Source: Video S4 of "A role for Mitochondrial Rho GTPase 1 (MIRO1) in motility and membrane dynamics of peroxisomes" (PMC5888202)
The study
The authors work with cultured mammalian cells, using live imaging, automated tracking and mathematical modelling. They ask whether MIRO1, a GTPase known to link mitochondria to microtubule motors, also acts on peroxisomes. To avoid effects on mitochondria they made Myc-MIRO1Pex, in which the membrane anchor is swapped so that the protein goes only to peroxisomes.

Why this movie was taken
It shows a C109 cell (skin fibroblast from a healthy human control) co-transfected with Myc-MIRO1Pex and EGFP-ACBD5 TMD-T. The EGFP fusion (green) labels the peroxisomal membrane; Myc-MIRO1Pex is not itself visible. The companion Video S3 is the same cell type with the marker alone. Single panel, spinning-disk microscopy at 37°C. The methods give continuous stacks of 9 planes (0.5 µm, 100 ms exposure per plane); the movie has 125 frames, played at 10× real speed. The exact frame interval is not stated and no clock is printed. Scale bar 20 µm.

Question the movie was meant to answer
How many peroxisomes are there, how are they distributed, and how do they move in a fibroblast expressing peroxisome-targeted MIRO1?

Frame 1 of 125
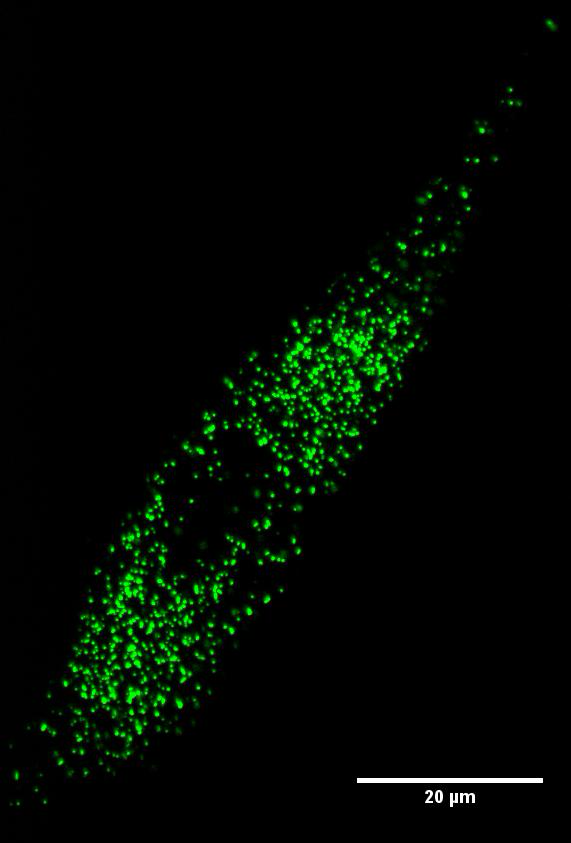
This living human fibroblast holds many hundreds of peroxisomes, single-membrane organelles that break down fatty acids and handle hydrogen peroxide. EGFP is carried on the tail anchor of ACBD5, so it marks their membranes while the rest of the cell stays dark. In mammalian cells generally, most peroxisomes jiggle in place, often held near the ER, while a minority make long runs on microtubules driven by kinesin and dynein. New ones form largely when existing peroxisomes elongate, constrict and divide. The experiment asks whether MIRO1, a motor adaptor, alters these behaviours when placed on peroxisomes. Extra motor recruitment could redistribute the organelles, and pulling on their membranes could favour elongation and division.

At the start, peroxisomes crowd the cytoplasm on both sides of a sparsely labelled central region, almost certainly the nucleus, and thin out toward the two tips of the roughly 100 µm spindle-shaped cell. A few sit far out in the narrow process, so the population is not confined to the cell centre. Nearly all are separate dots, with some short rods or touching pairs and no long tubules, which fits a population that divides efficiently. Whether MIRO1 raised their number cannot be judged without the marker-only cell, and one frame says nothing about motility.

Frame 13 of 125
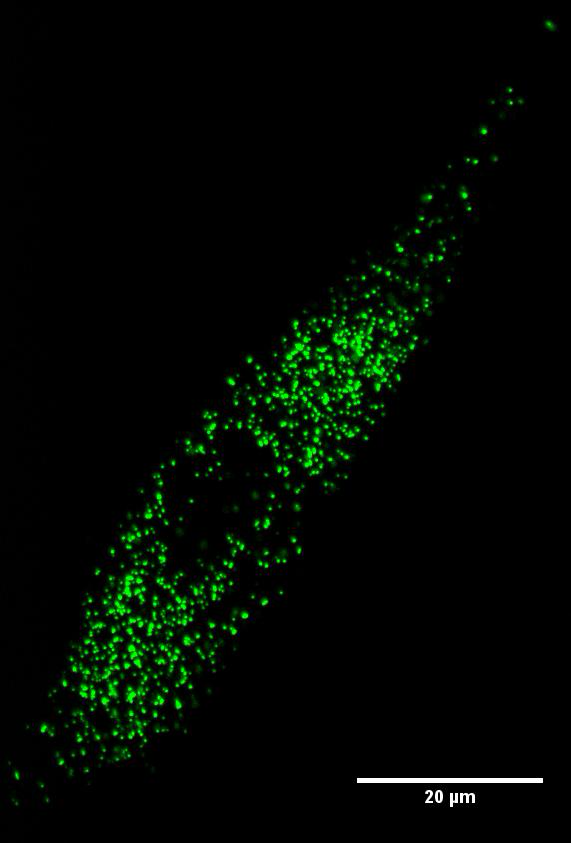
Most peroxisomes stay close to where they began, while a few travel. The dense clusters on either side of the nucleus keep their shape, and within them individual organelles shift slightly and trade neighbours, consistent with jostling while held by tethers or crowding. Even the outermost peroxisomes near the tip barely move.

In the narrow process, one small peroxisome leaves its brighter neighbour and advances steadily about 2.8 µm toward the tip, while a dimmer one on the other side of that neighbour appears to move about 2 µm the same way. The imaging settings imply at least 0.9 s per stack, so these 12 intervals last at least 11 s, and the average speed of the first is about 0.25 µm/s or less. Persistent, one-way motion suggests motor transport. If microtubule plus ends point outward here, as is usual in fibroblasts, kinesin is the likely motor, perhaps recruited by MIRO1. The small peroxisome already lay apart from its neighbour at the start, so this is departure rather than division.

Traffic also runs the other way: at the edge of the process-side crowd, another peroxisome slides about 2 µm toward the nucleus, most of it within three intervals, as a dynein-driven run would. Runs like these also occur without added MIRO1, and the overall distribution has not shifted.

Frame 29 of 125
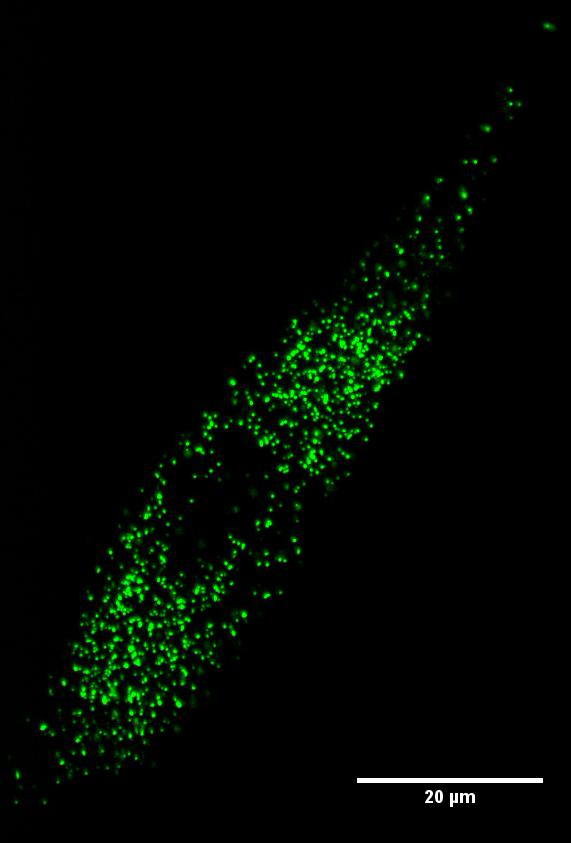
Most peroxisomes hold their positions, but at the base of the process one bright peroxisome makes a clear outward run. Over these 16 intervals, at least 14 s, it advances about 4.8 µm toward the tip, mainly in two bursts of roughly 1.8 µm that each last about three intervals, with a slower stretch between. A burst of that size implies up to about 0.7 µm/s, and its stop-and-go course along one line suggests a microtubule motor that pauses or meets resistance. Kinesin is the likely motor if plus ends point outward here, though nothing in the movie reports which motor is bound.

Nearby, another small peroxisome moves outward along the margin by 1–2 µm and then slips back, and a third drops slightly toward the nucleus, so both directions of travel are in use in this region.

Elsewhere the two perinuclear crowds keep their outlines, and the peroxisomes lining the nucleus and most of those far out in the process stay in place, as expected if tethers or a crowded cytoplasm restrain them. The population remains punctate, with no clear elongation or division, and single runs like this do not shift the overall distribution.

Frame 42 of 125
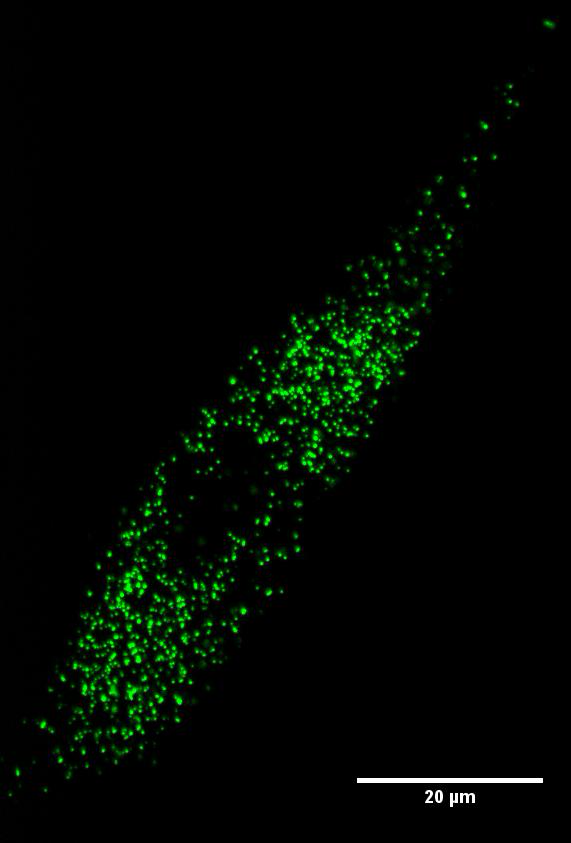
The bright peroxisome that had just run outward at the base of the process now reverses. Over these 13 intervals, at least 12 s, it retreats about 2 µm toward the nucleus within the first seven intervals, edges partly back, then moves inward again. Going out and back along nearly the same line suggests one microtubule carrying an organelle with both kinesin and dynein available, which is what MIRO1 could supply by recruiting the TRAK adaptors that bind both motors [PMC6284566]. Ordinary peroxisomes reverse too, so this does not show a MIRO1 effect. Several neighbours there rearrange by roughly 1–2 µm in mixed directions.

Most other peroxisomes remain confined. A short row beside the nucleus and a nearby close pair keep their spacing. The organelles far out in the narrow process also hold formation; their common shift of about 0.3 µm is shared by the whole cell, so it is drift rather than transport. Near the opposite tip, one peroxisome appears to move about 1 µm toward the cell body.

These mixed directions do not amount to net kinesin-driven export. Neither sustained elongation nor a clear division is visible.

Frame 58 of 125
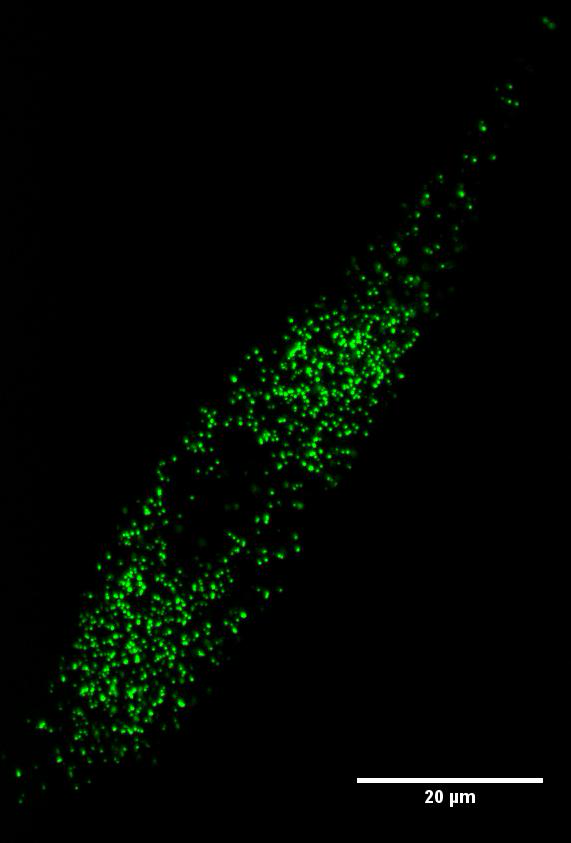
One peroxisome crosses open cytoplasm beside the nucleus at motor speed. Over these 16 intervals, at least 14 s, a small peroxisome leaves the sparse zone flanking the nucleus and travels between 4.5 and 5 µm to the edge of the process-side crowd. It covers about 3 µm in the first four intervals, up to roughly 0.8 µm/s, stalls and slips back slightly for several intervals, then makes a second dash of about 1.7 µm in three. Dash, pause and dash along one path is hard to explain by jostling and fits intermittent microtubule transport. The movie does not show the filament's polarity, so the motor cannot be named.

Around it, positioning is largely static. The perinuclear crowds, the row beside the nucleus and the small group far out in the process keep their arrangement, which continues to fit tethering or crowding. At the base of the process, several peroxisomes again shift by 1–2 µm in mixed directions.

The outermost peroxisome at the far tip, a short rod earlier, now resolves into two dimmer spots about 0.85 µm apart. This could be a late constriction or fission step, but two touching peroxisomes rotating or parting would look the same. Neither outward accumulation nor widespread division is apparent.

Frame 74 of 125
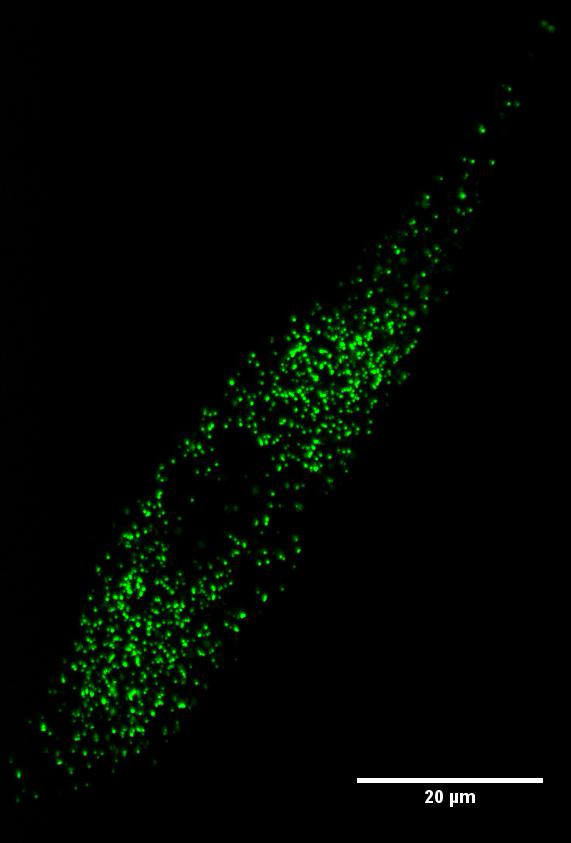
Most peroxisomes in this fibroblast again stay where they were, which supports the picture of organelles held by tethers or crowding and pulled only occasionally. Over these 16 intervals, at least 14 s, the row and close pair beside the nucleus and the three-organelle group far out in the process keep their arrangement.

The two spots at the far tip remain about 0.85 µm apart. They may be neighbours or the halves of one divided or constricted peroxisome; the lack of further separation leaves both possibilities open.

At the base of the process, one peroxisome creeps about 1.6 µm outward and comes to rest beside another at the margin. The margin peroxisome therefore gains its neighbour by arrival, not by division. A second peroxisome moves in from the margin by a similar distance, so traffic here still goes both ways. Near the opposite tip, one appears to shift about 1 µm outward. Such mixed, slow motion fits brief motor pulls or jostling, with no net outward transport.

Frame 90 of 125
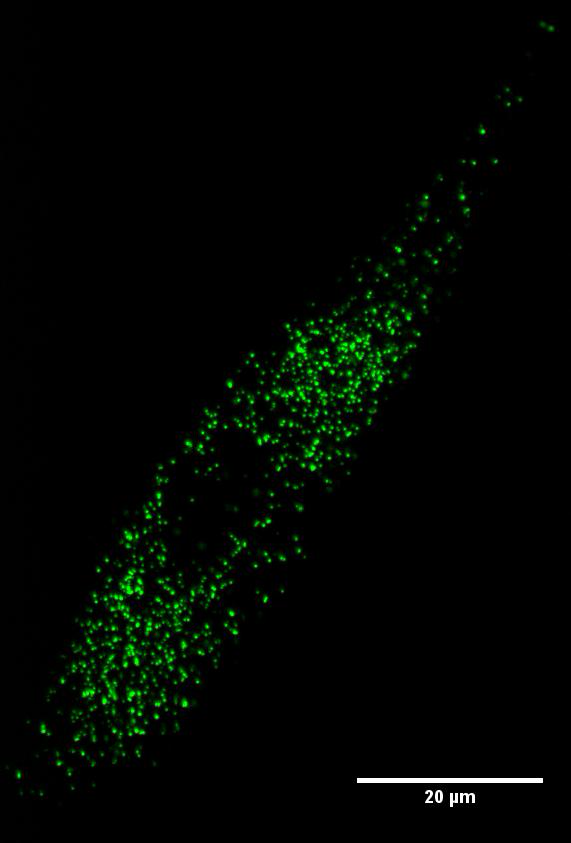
Peroxisomes in the sparse parts of the fibroblast make directed moves, while the two perinuclear crowds keep their outlines and mix only internally. Over these 16 intervals, at least 14 s, one peroxisome leaves a small cluster beside the nucleus and slides about 3 µm along the nuclear edge, away from the process side. It passes a stationary neighbour and comes to rest among others. Most of that distance is covered in about six intervals, up to roughly 0.55 µm/s, which fits a microtubule run that skirts the nucleus, perhaps driven by dynein or kinesin. The row and close pair on the opposite edge stay put, so restraint and transport coexist within a few micrometres.

At the base of the process, a bright peroxisome moves about 2 µm outward before coming back slightly, and its neighbours reshuffle. The three-organelle group far out in the process loosens as one member shifts about 0.7 µm. At the cell margin just past the nucleus, a bright peroxisome creeps inward by roughly 1 µm in small steps, which tether slack or cytoplasmic flow could also explain.

The pair at the far tip draws slightly apart, to about 1 µm, but fission remains unproven. Motion in several directions leaves no net outward transport.

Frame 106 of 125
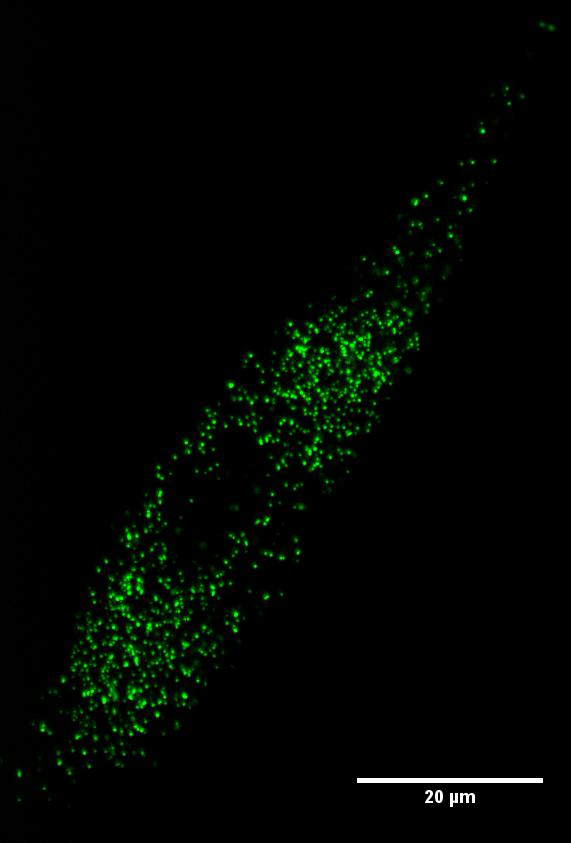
A bright peroxisome at the base of the process makes another outward run against an otherwise restrained background. Over these 16 intervals, at least 14 s, it ends about 3 µm nearer the tip, and about 2.5 µm of that comes in one dash of four intervals, up to roughly 0.7 µm/s. It slips past two smaller peroxisomes and then halts. A sudden start, a fast stretch and a stop suggest that a motor engaged and then let go, or that a tether caught the organelle again. Kinesin is plausible if plus ends point outward, with or without help from MIRO1.

Another bright peroxisome there moves about 1 µm toward the margin. In the row along the nuclear edge, one member appears to step nearly 2 µm away and then partly return, as a brief pull against a tether would do.

The bright peroxisome at the margin beside the nucleus shifts by no more than about 0.5 µm, the close pair along the nuclear edge stays put, and the crowds keep their outlines. The pair at the far tip remains about 1 µm apart at nearly unchanged brightness, so it offers no new support for fission. No elongation appears, and single runs do not change the distribution.

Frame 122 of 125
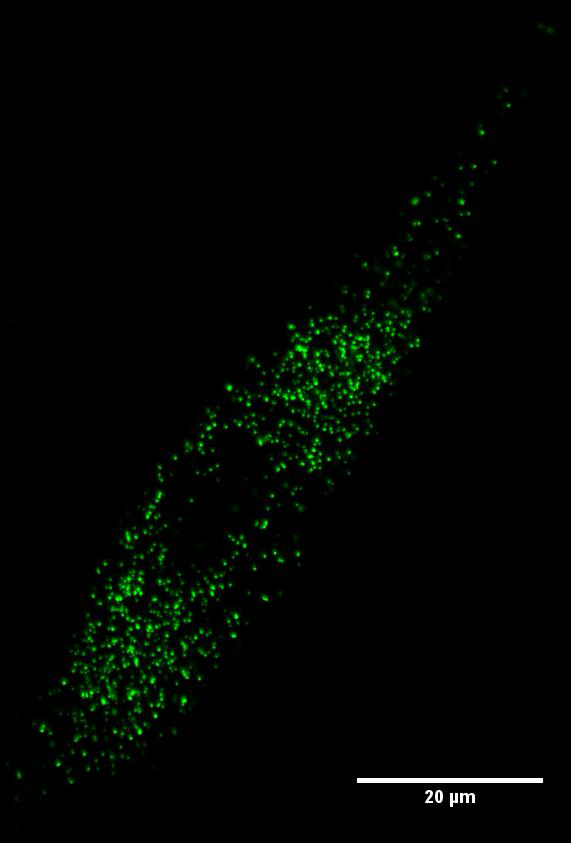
Most of the fibroblast's peroxisomes end this stretch as they began, restrained by tethers or crowding and nudged locally. Over these 16 intervals, at least 14 s, both perinuclear crowds and the bright peroxisome at the margin beside the nucleus hold their places. At the edge of the process-side crowd, one faint peroxisome appears to move between 2.5 and 3 µm toward the nucleus over about ten intervals, a likely inward motor run, though its faintness makes its identity less secure. In the row on the other side of the nucleus, neighbours shift by up to about 1 µm and change spacing, and near the tip opposite the narrow process one peroxisome appears to move about 1 µm outward. Brief motor pulls or jostling could explain both.

The pair at the far tip and one member of the nearby three-organelle group grow fainter, probably through bleaching or depth, so this is not evidence of peroxisome loss.

Across at least 109 s, the cell shows several runs of roughly 2–5 µm, some outward and some inward, but no net redistribution and no convincing fission. That does not exclude an earlier MIRO1 effect on number, placement or motility, which requires comparison with marker-only cells and tracking.

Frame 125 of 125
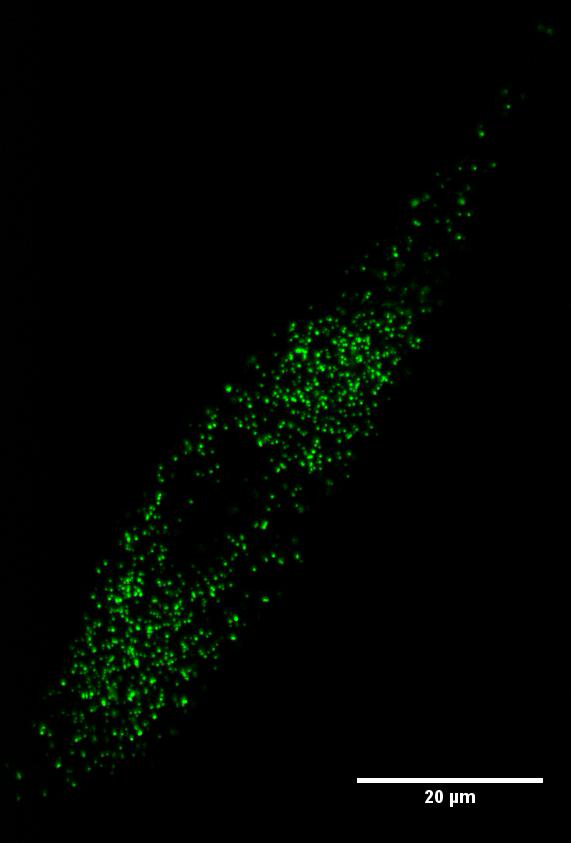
Most of the fibroblast's peroxisomes remain held in place over these last three intervals, at least about 2.7 s. The bright margin peroxisome, the close pair beside the nucleus and the group far out in the process keep their arrangement, and the perinuclear crowds show only slight internal jostling. This is what tethering or a crowded cytoplasm would produce between infrequent motor pulls.

The exception is again the base of the process, where a few small peroxisomes near the margin seem to change position by 1–2 µm. A shift that quick would be within the range of microtubule motors, probably helped by the sparser cytoplasm there, but faint organelles entering or leaving the imaged depth could mimic it.

The peroxisomes stay punctate, with no elongation or new division, so the movie ends with their many separate dots spread between both perinuclear crowds and the process, and no sign of ongoing MIRO1-driven export.

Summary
This fibroblast positions its peroxisomes by balancing intermittent, bidirectional microtubule runs against restraint, probably ER tethers and cytoplasmic crowding. In human fibroblasts, loss of the ER tether protein ACBD5 raises peroxisome movement [PMC5294785], which supports the tether idea; the marker here carries only ACBD5's tail anchor. About 700 resolvable peroxisomes, mostly punctate, form two dense crowds flanking the probable nucleus and thin out toward both tips. With at least 0.9 s per stack, the movie lasts at least about 112 s.

Most organelles jitter in place, but a few run 2–5 µm. One advances 2.8 µm outward in the narrow process (frames 1–13) while another slides about 2 µm inward at the edge of the process-side crowd. A bright one at the base of the process runs 4.8 µm outward (frames 14–29), then reverses by about 2 µm (by frame 36). Later runs cross open cytoplasm beside the nucleus (frames 42–56), follow the nuclear edge (frames 82–88) and go outward again at the base (frames 97–101). Both crowds keep their outlines. By frame 58 a rod at the far tip resolves into two spots, without proof of fission. No net redistribution or tubule growth appears; gradual dimming is probably bleaching rather than loss.

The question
The movie answers partly. About 700 peroxisomes can be resolved, a minimum because those in the crowds overlap, and the count stays nearly constant. Their distribution is clear throughout: two perinuclear crowds, with a minority extending to the tips and no pile-up there. Most oscillate, typically ending about 0.15 µm from their start after 12 intervals; the runs are occasional, go both ways and reach up to roughly 0.8 µm/s in bursts if a stack takes 0.9 s. The companion marker-only cell has about 510 resolvable peroxisomes and fewer runs above 2 µm (about 10 against 24 for clearly visible organelles). That fits more peroxisomes and more runs with MIRO1, but it is one cell against one, and linking errors rise with density, so a MIRO1 effect needs many cells.

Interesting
First, the base of the process is a hotspot. At matched brightness, 10–14% of single-interval steps there exceed 0.3 µm, against 1–2% in the crowds and about 1% or less in the still sparser far process. Sparseness alone therefore does not explain it; fewer tethers or better microtubule access might. I am fairly sure of the difference, not of the cause. Regional tracking with labelled microtubules and ER, then nocodazole or loss of the ACBD5–VAPB tether, would test it.

Second, the same bright peroxisome runs outward and then reverses (frames 14–36). Opposing motors on one organelle would do this, and MIRO1 works with TRAK adaptors, kinesin and dynein [PMC6284566]. The reversal is clear, the motors are inferred. Acute dynein or kinesin inhibition would show which leg fails.

Third, the rod at the far tip becomes two spots, about 0.6 µm apart at the start, 0.85 µm by frame 58 and 1.0–1.1 µm late on. This could be fission without a long tubule stage, or two neighbours separating; I have low confidence in fission. Imaging DRP1 with a matrix marker at higher resolution would distinguish them.

